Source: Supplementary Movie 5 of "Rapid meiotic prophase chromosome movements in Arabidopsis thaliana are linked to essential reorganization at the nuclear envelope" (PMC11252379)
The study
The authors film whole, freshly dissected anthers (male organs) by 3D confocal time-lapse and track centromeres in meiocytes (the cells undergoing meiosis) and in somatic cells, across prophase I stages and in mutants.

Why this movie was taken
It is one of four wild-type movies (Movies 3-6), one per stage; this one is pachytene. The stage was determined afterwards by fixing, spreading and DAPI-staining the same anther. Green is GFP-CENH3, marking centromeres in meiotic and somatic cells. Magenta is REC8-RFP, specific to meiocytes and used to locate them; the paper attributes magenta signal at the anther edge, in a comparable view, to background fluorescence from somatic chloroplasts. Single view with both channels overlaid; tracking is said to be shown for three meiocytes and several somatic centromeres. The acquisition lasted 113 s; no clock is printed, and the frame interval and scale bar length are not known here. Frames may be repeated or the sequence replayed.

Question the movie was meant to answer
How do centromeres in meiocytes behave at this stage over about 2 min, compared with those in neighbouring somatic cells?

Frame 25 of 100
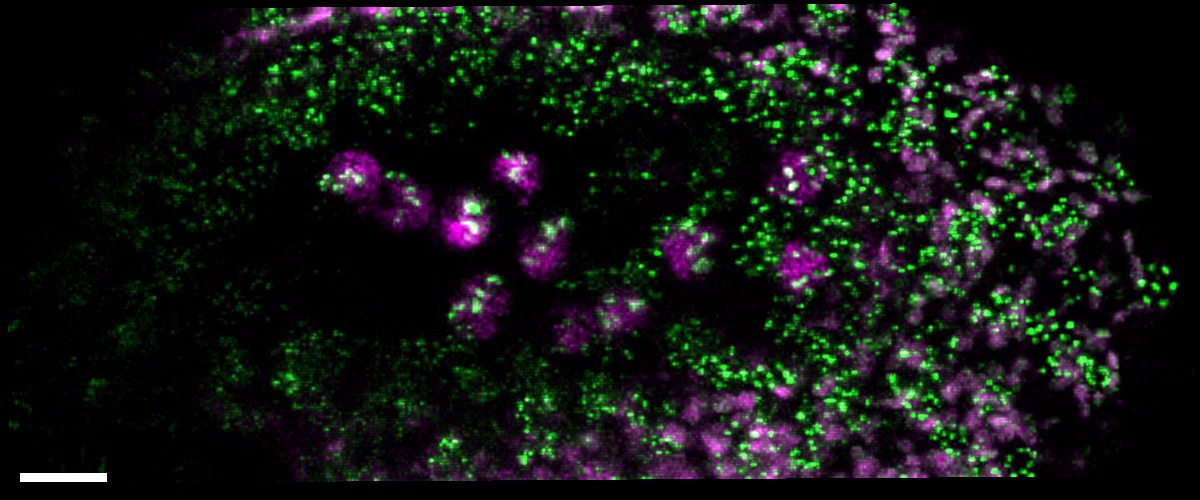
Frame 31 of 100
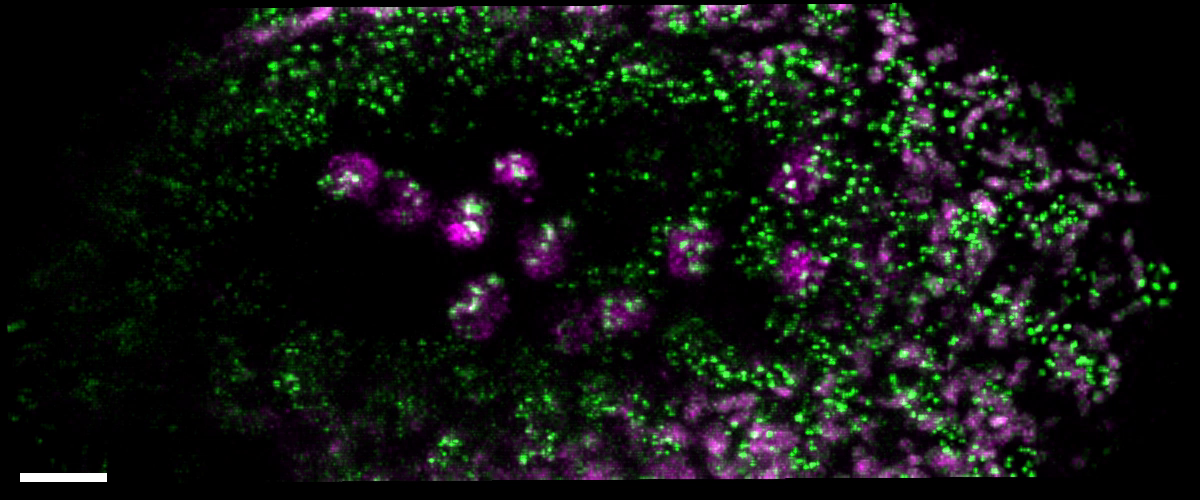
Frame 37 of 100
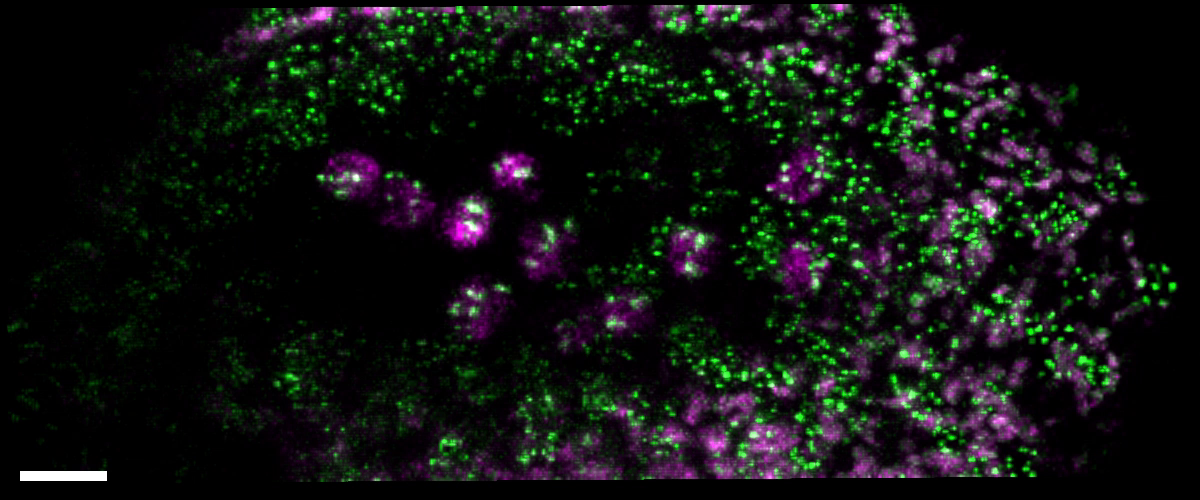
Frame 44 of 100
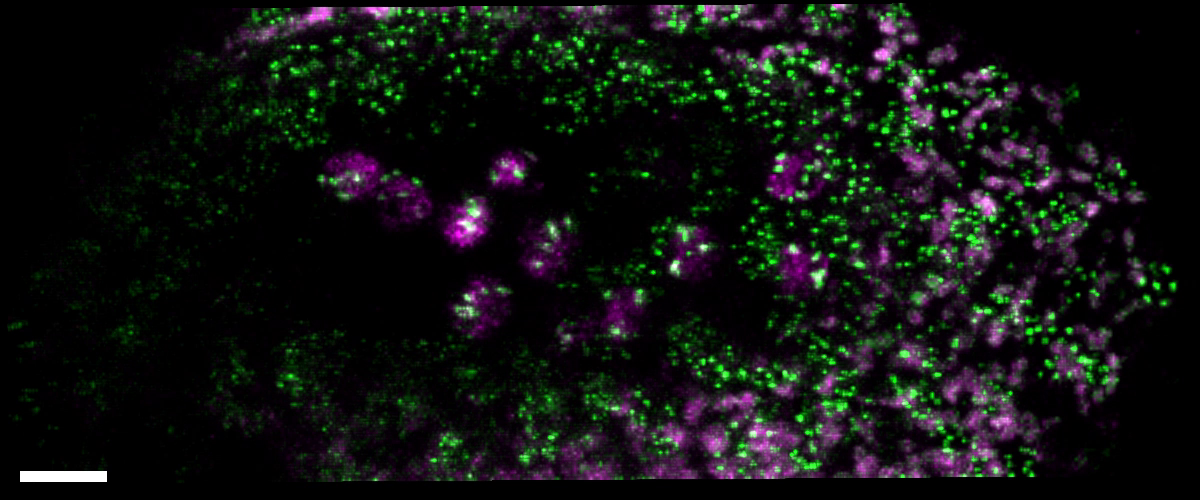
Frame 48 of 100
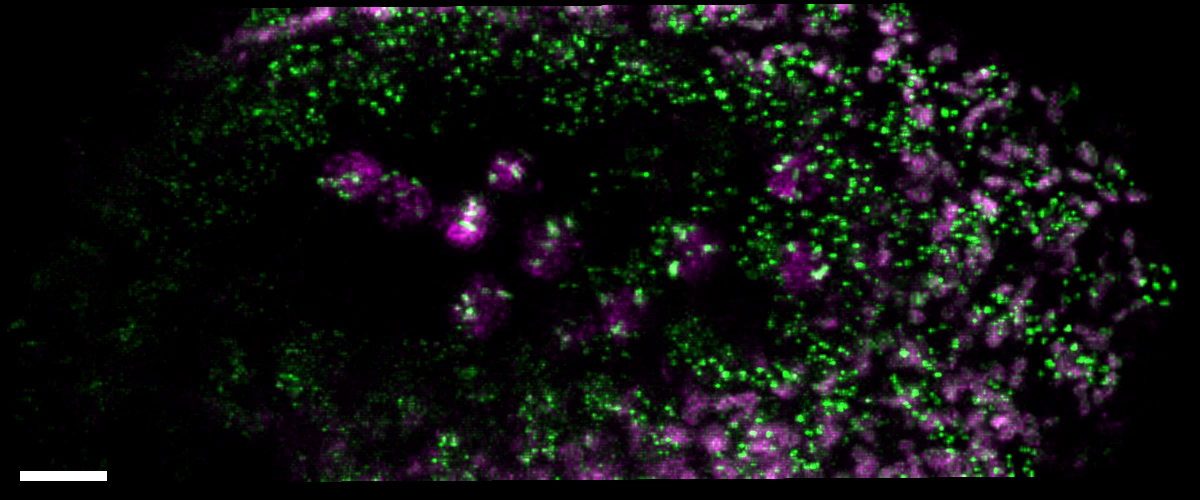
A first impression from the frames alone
A REC8-marked tail separates from the main chromatin, then a gap opens and one centromere patch is left outside the REC8 mass. Seen: from frame 1 to about 29 this nucleus has a tapering REC8 extension at its lower side. Around frames 30-34 the tail becomes an isolated weak spot and the main mass becomes rounder. At frames 41-42 a dark gap lies between the main mass and a thin REC8 strand, and a CENH3 patch sits at the outer side. At frames 44-48 that patch appears as a dim streak separated from the compact REC8 mass. Known: pachytene chromosomes can attach to the envelope by their ends, and nuclei contain a large nucleolus that excludes chromatin. Inference: most bivalents may swing together to one side of the nucleus or around the nucleolus, while one bivalent stays tethered at the envelope and is drawn out as a strand. If so, bivalents can differ in tethering within one nucleus, and the collective movement of chromatin is larger than centromere tracks alone suggest. Selective bleaching that hides weak REC8, or movement in depth, could exaggerate the gap.

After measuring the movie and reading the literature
Meiotic chromosomes swing round, leaving one strand behind
In one Arabidopsis pollen-mother-cell nucleus out of ten looked at, the chromosome mass appears to swing round inside the nucleus while one thin chromosome tail stays put for the first minute, and a gap opens beside it.

In early meiosis, chromosomes are moved about inside the nucleus by their ends. This movie follows centromeres. The first reader looked at the REC8 axis label and saw a tail leave the chromatin of one pachytene nucleus, a gap open, and a centromere patch left outside.

The decisive tests (original z-stack, envelope marker, nucleolar marker) are not in the files. The event was found in 1 of 10 nuclei of this movie and by eye in none of 10 zygotene and 4 diplotene nuclei. What follows concerns that one nucleus.

Only 18 distinct images exist, about 6.6 s apart; the claimed interval covers eight. A REC8 tail is joined to the mass at first and looks detached from about 66 s. The largest empty disc grows from 0.65-1.15 to 1.5-1.75 µm, and the empty share of the outline from 10-16% to 21-28%. Nine neighbours that faded to a similar degree never exceed 17%, although this nucleus was already the emptiest at the start. Bleaching alone is therefore a poor explanation. The centromere patch is not outside REC8: its magenta-to-green ratio exceeds somatic spill-over.

The stills hid the movement. Around the nuclear centre the pattern turns by 105° (REC8) or 141° (CENH3), while the tail stays at 282-290° for the first minute. The same measure gives at most 6° in five leptotene and 30° in eight diplotene nuclei; one of ten zygotene nuclei passes 90° in both channels. Against this reading, the two channels disagree at 60 s (42° and 87°), the turning is not rigid, one step hit the search limit, and after 66 s several rim spots coexist, so whether the tail then follows, fades in depth or is replaced is open.

All pieces fit inside a nucleus of the published 8.8 µm. The dark space may be the peripheral nucleolus, which pushes REC8 aside in fixed nuclei, but it is smaller than the 4-5 µm nucleolus outlined there. One bivalent, and tethering at the envelope, are inference, made reasonable by a fixed pachytene nucleus with a few telomeres apart from the cluster.

The paper reports rapid, mostly uncorrelated centromere movement with a static envelope and leaves brief synchrony open. This nucleus was not tracked. I could not open Fig. 3, which plots the correlations. Rotation plus separate chromosome movement is known in mouse, and for maize through a citing paper. I judge it a single new example of a known kind.

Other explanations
1. Turning or tilting of an asymmetric chromatin mass with its tail, seen in projection (about 0.2). For: common direction; tail and patch dim late; no depth information. Against: tail under 10° while the rest shifts 42-87° in 60 s, though a tail near the turning axis would also look still.
2. Bleaching or display black level hides weak REC8 bridging the gap (about 0.1 as sole cause; likely exaggerates it). For: REC8 drops to a third; early images saturated (264 px at frame 3, 0 at frame 48); the paper says REC8-RFP fades quickly. Against: nine neighbours keep 7-13% empty share. No bleach-corrected original could be tested.
3. Tail or patch belongs to another nucleus above or below (about 0.05). For: apparent projection. Against: tail is joined to the mass at first; patch emerges beside it and carries REC8.
4. Other, including envelope deformation or a different REC8 segment replacing the tail at the rim after 66 s (about 0.1). For the second: the extra rim spots. Against deformation: positions fit a normal nucleus; in Movie 7 the envelope stays round and static while centromeres move (one nucleus).

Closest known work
Nearest opened: PMC6096571 (mouse SC live imaging): nuclear rotation plus SC movement inside the nucleus; XY displacement combines both; it cites Sheehan and Pawlowski 2009 for maize pachytene (ends faster than interstitial regions; rotations back and forth or in one direction). Left as new: one Arabidopsis pachytene example in which an axis segment lags behind the turning mass.
PMC11252379 (source, opened): same cells; centromere tracks only, movement described as uncoordinated, no nuclear rotation.
PMC5767173 (review, opened in part): telomere-led movement, envelope deformation and rotation at pachytene.
Not opened, abstract openings only: PMC4263375 (mouse), PMC6559805 (Arabidopsis live meiosis), PMC8656277 (yeast telomere pauses and runs). The maize paper was not returned by the search and not opened.

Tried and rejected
Nearest-peak tail tracking failed after frame 34 and was replaced by rim peaks, which are themselves ambiguous after 66 s. Empty-disc value at frame 20 (2.78 µm) came from a stray object. Two-period hull comparison was distorted by stray signal. Tail/core ratios before frame 12 are distorted by saturation. A check ran out of memory at Movie 1, after counts for the zygotene, leptotene and diplotene movies. Tails in other movies were judged by eye only, and REC8 in diplotene is weak. Angular shifts use a centre set by eye and include some somatic signal in crowded cells. Correction to my first version: zygotene '2 of 10 over 90°' held in REC8 only; in both channels it is 1 of 10. Also withdrawn: that the tail certainly follows the mass after 60 s.

